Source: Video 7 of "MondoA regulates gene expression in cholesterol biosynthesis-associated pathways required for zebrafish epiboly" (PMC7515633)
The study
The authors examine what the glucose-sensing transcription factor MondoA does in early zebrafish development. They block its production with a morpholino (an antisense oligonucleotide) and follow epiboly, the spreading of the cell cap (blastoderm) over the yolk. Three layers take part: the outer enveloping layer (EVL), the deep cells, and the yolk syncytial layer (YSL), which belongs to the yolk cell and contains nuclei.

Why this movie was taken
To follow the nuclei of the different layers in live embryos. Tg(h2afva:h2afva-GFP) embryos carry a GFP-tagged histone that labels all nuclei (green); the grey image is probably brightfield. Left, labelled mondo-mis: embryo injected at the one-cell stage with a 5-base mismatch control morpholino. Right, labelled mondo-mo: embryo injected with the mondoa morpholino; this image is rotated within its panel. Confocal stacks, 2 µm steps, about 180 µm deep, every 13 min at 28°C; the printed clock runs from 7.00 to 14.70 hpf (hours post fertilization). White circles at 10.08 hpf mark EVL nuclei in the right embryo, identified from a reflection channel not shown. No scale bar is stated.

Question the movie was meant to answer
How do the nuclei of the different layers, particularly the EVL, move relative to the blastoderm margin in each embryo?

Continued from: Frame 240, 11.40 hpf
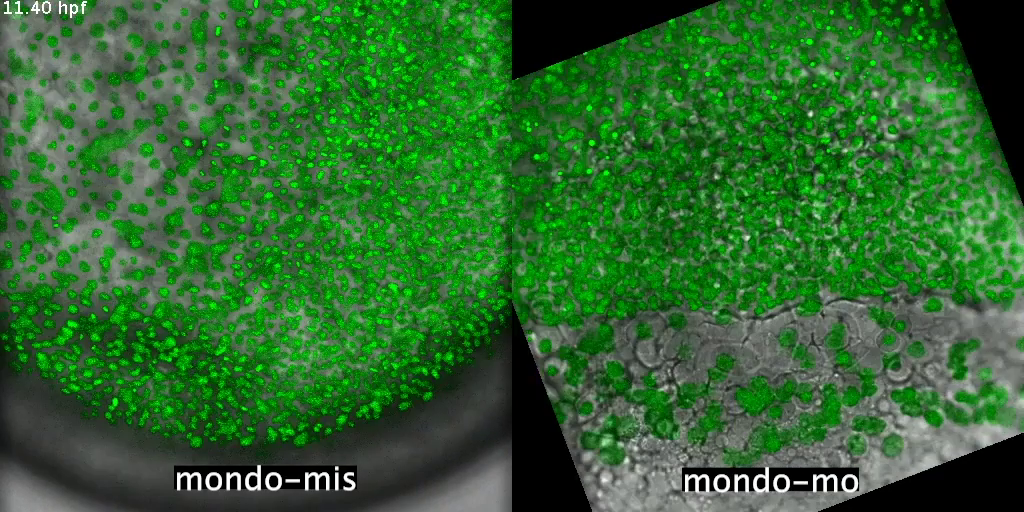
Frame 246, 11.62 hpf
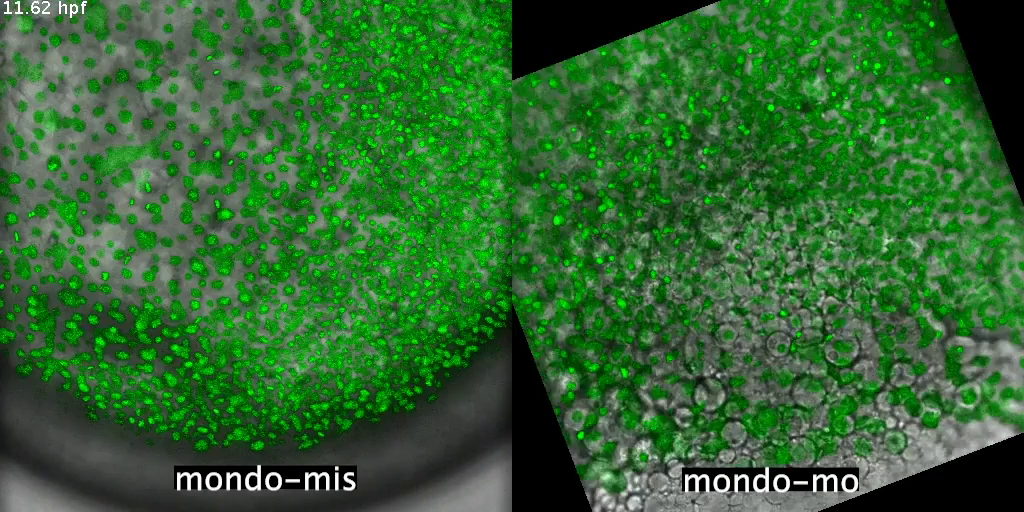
The morphant's tissue architecture collapses within this single 13-min step, probably because the yolk cell or its covering ruptures. The deep-cell margin, which had crept vegetalward for hours, disappears across most of its width and survives only as a refractile remnant on one flank. Deep-cell nuclei disperse and thin out, and round, globule-like profiles, many without a nucleus, now fill much of the former margin and gap. This supports the earlier suspicion of surface failure and weakens the idea that the smoothing margin reflected better cohesion.

Loss of tension in the EVL and YSL could let yolk and cells spill and mix. Many nuclei behind the old margin now look small, compact and bright, probably condensed chromatin in dying cells. A roll or focus shift may contribute, but would not readily explain both changes. Nuclear positions here therefore no longer report epiboly.

The control stays intact, and its sparse animal-side region keeps expanding, so general imaging damage is less likely.

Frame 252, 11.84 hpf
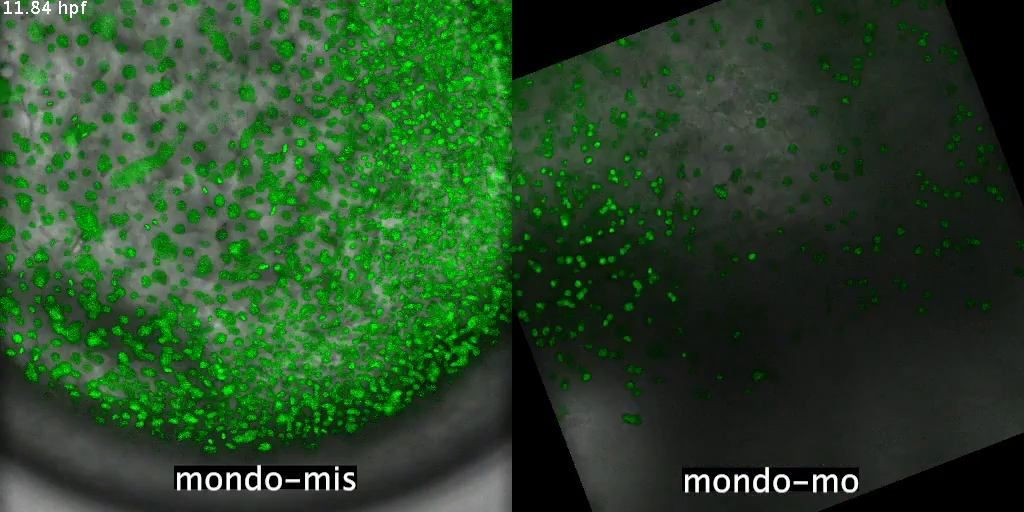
The morphant has now almost certainly lysed, completing the collapse that began one step earlier. More than half of its detectable nuclei disappear from view within 13 min, and the deep-cell layer, the last margin remnant and the globules all go with them. Only scattered, mostly small, rounded nuclei remain, most densely on one flank and without any layered order. No migration at the earlier creeping pace could empty the field so quickly. The yolk cell probably burst and the blastoderm fell apart, while spilled yolk and cell debris may explain the darkened transmitted image and hide nuclei that are still there. A large displacement of the embryo could also remove nuclei from view, but the preceding disintegration favours rupture. Whether MondoA loss, failed yolk enclosure or handling triggered it cannot be told from one embryo.

The control stays intact with its visible vegetal edge unchanged. Its animal-side region remains sparse, and large, patchy nuclear clusters, probably YSL, stand out more clearly there, supporting the view that YSL clumping is not specific to the morphant.

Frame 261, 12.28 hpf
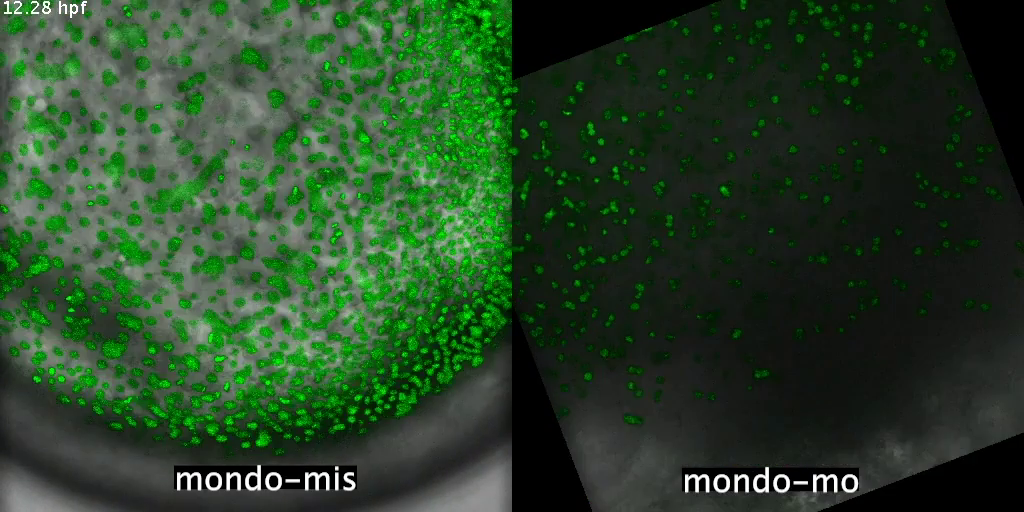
The morphant's remains have settled and no longer behave like a living embryo. Recognisable nuclei, including a short chain on the denser flank, keep almost the same positions over 26 min, with little of the spreading or clump exchange seen before collapse. The histone-GFP signal persists because tagged histones stay bound to chromatin after death, so a visible nucleus need not belong to a live cell. Most nuclei on that flank dim as the transmitted image darkens, probably from light scattering by spilled yolk, though chromatin breakdown could add to it. More nuclei become visible toward the animal side by 12.28 hpf while their neighbours stay put, so some nuclei missing at 11.84 hpf were probably only obscured.

In the control, the sparse region now extends toward the vegetal side and the small, dense nuclei retreat further to the opposite flank. Deep cells therefore probably keep converging after epiboly, exposing more clumped, probable YSL nuclei. The visible vegetal edge still stays put.

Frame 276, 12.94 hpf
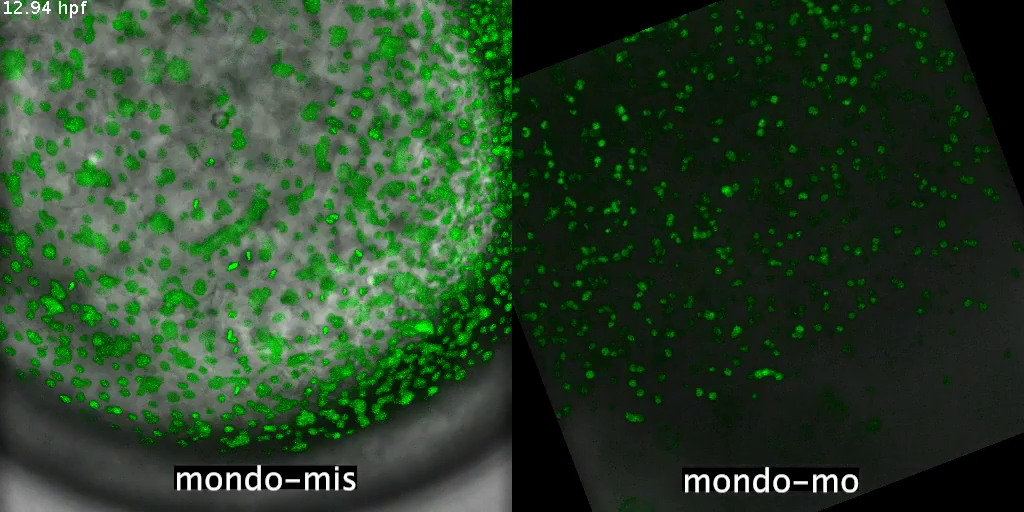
The control embryo's deep cells are still clearing the sparse face: the small, dense nuclei thin out and retreat toward the opposite flank, while the visible vegetal edge stays put. A long mass of probable YSL nuclei becomes slimmer and drifts toward that same flank and vegetalward. Other clumps shift with it, so the YSL may be converging along with the overlying cells, as is known in zebrafish, although a slow roll of the embryo could move both layers together. Near this mass, several very bright, compact bars appear by 12.94 hpf. These are probably condensed mitotic chromosomes in dividing EVL or deep cells, since YSL nuclei no longer divide.

The morphant's remains hardly move. About 40% more nuclei become visible, many brightening in place, although the transmitted image stays dark and even dims further overall. Their return argues that chromatin breakdown was at most a minor cause of the earlier dimming. The nuclei were probably hidden by debris lying between them and the objective, which then cleared, or they settled into the imaged depth. This recovery of signal is not renewed migration.

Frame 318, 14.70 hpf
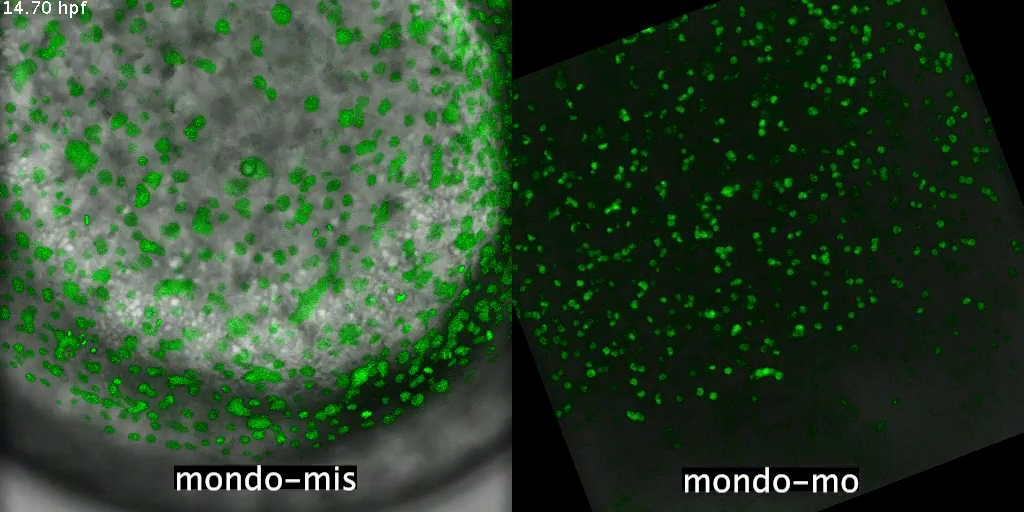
The control embryo has moved past epiboly, and its face over the yolk now carries a sparse, mixed layer of nuclei. Small, dense nuclei thin out further along the vegetal rim and remain crowded mainly on one flank, which fits continued deep-cell convergence. The burst of very bright bars fades by 13.82 hpf, with only isolated ones later, as expected of brief mitoses. Beside one probable YSL clump, several tiny bright fragments appear by 14.70 hpf, perhaps a dying cell, but their origin is unclear.

The long YSL mass bends and can no longer be followed confidently. A small round body, probably at the embryo's surface, drifts the same way throughout, toward that flank and vegetalward. Slow rolling therefore probably accounts for part of the shared drift I attributed to YSL convergence.

The morphant's nuclei keep their positions for over 1.5 h, confirming lifeless remains. Whether slow epiboly would have finished stays unanswered; its layer uncoupling is interpretable only before collapse.

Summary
Epiboly spreads the EVL, deep cells and YSL over the yolk. In zebrafish generally, the EVL rim is attached to the YSL, whose actomyosin helps tow it, while deep cells spread partly by intercalating. In the control, deep-cell nuclei advance from 7.00 hpf behind scattered, probable YSL nuclei, overtake the visible ones, and cover nearly all the visible yolk by 9.20 hpf; the last pale strip at the vegetal limb is gone by 10.08 hpf. Convergence, probably with some embryo rolling, then thins one face while dense nuclei collect on the opposite flank.

In the morphant, probable YSL nuclei start crowded at the margin. They move slowly vegetalward, but deep cells advance even less, opening a gap from about 8.98 hpf. By 10.08 hpf the central leading YSL nuclei have travelled about five times as far as the deep-cell margin, and marked EVL nuclei occupy the gap. Near the centre the separation stops widening after 10.08 hpf and partly closes by 11.40 hpf. At 11.62 hpf the tissue collapses, probably through yolk rupture, and by 12.28 hpf its nuclei are essentially static, so later positions say nothing about epiboly.

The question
The movie answers this partly. In the morphant, all layers lag behind the control, but unequally: the deep cells form the rear front, EVL nuclei extend beyond them, and the most vegetal probable YSL nuclei lie farther still. The frames at 9.20 and especially 10.08 hpf show this uncoupling; comparison with 7.00 hpf shows that it develops over time. The EVL is therefore slowed but not held at the deep-cell margin. One marked EVL nucleus can be followed afterwards: it moves vegetalward somewhat further than the deep-cell margin until 10.52 hpf, then slows and stops after 10.74 hpf while the deep cells catch up.

EVL nuclei are marked at one time only and never in the control, so EVL speed cannot be compared between embryos. The EVL rim and vegetal pole are not resolved, and one embryo per condition cannot establish the MondoA effect, although another morphant filmed in the same study also shows late-emerging, probable YSL nuclei and a late gap.

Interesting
First, tiny, very bright, round nuclei scattered among the morphant's deep cells increase before collapse, from about 3 in one region at 7.00 hpf to about 20 at 10.08 hpf, while few appear in the control until then. They may be condensed nuclei of dying cells, so death could weaken deep-cell spreading. I am fairly sure of the change, less of its cause. Annexin V imaging, p53 knockdown, mondoa mutants and RNA rescue would test death and specificity.

Second, probable YSL nuclei clump and separate in the morphant, but the control also carries a large cluster at its front at 7.44–8.54 hpf and shows more from about 10.96 hpf. Clumping is therefore probably normal, and the morphant's distinctive feature is how late and how unevenly its YSL nuclei leave the margin. This is tentative; a YSL-restricted nuclear label with microtubule imaging, in several embryos, would test it.

Third, rounded profiles, a few enclosing nuclei, replace flat outlines by 11.40 hpf, just before collapse. EVL rounding or yolk-surface failure could precede rupture, although one rounded EVL cell was present for almost two hours without it. I am fairly sure of the order, unsure of the cause. Membrane and actin reporters, laser cuts for tension, and unimaged morphants would separate mechanical failure from imaging damage.

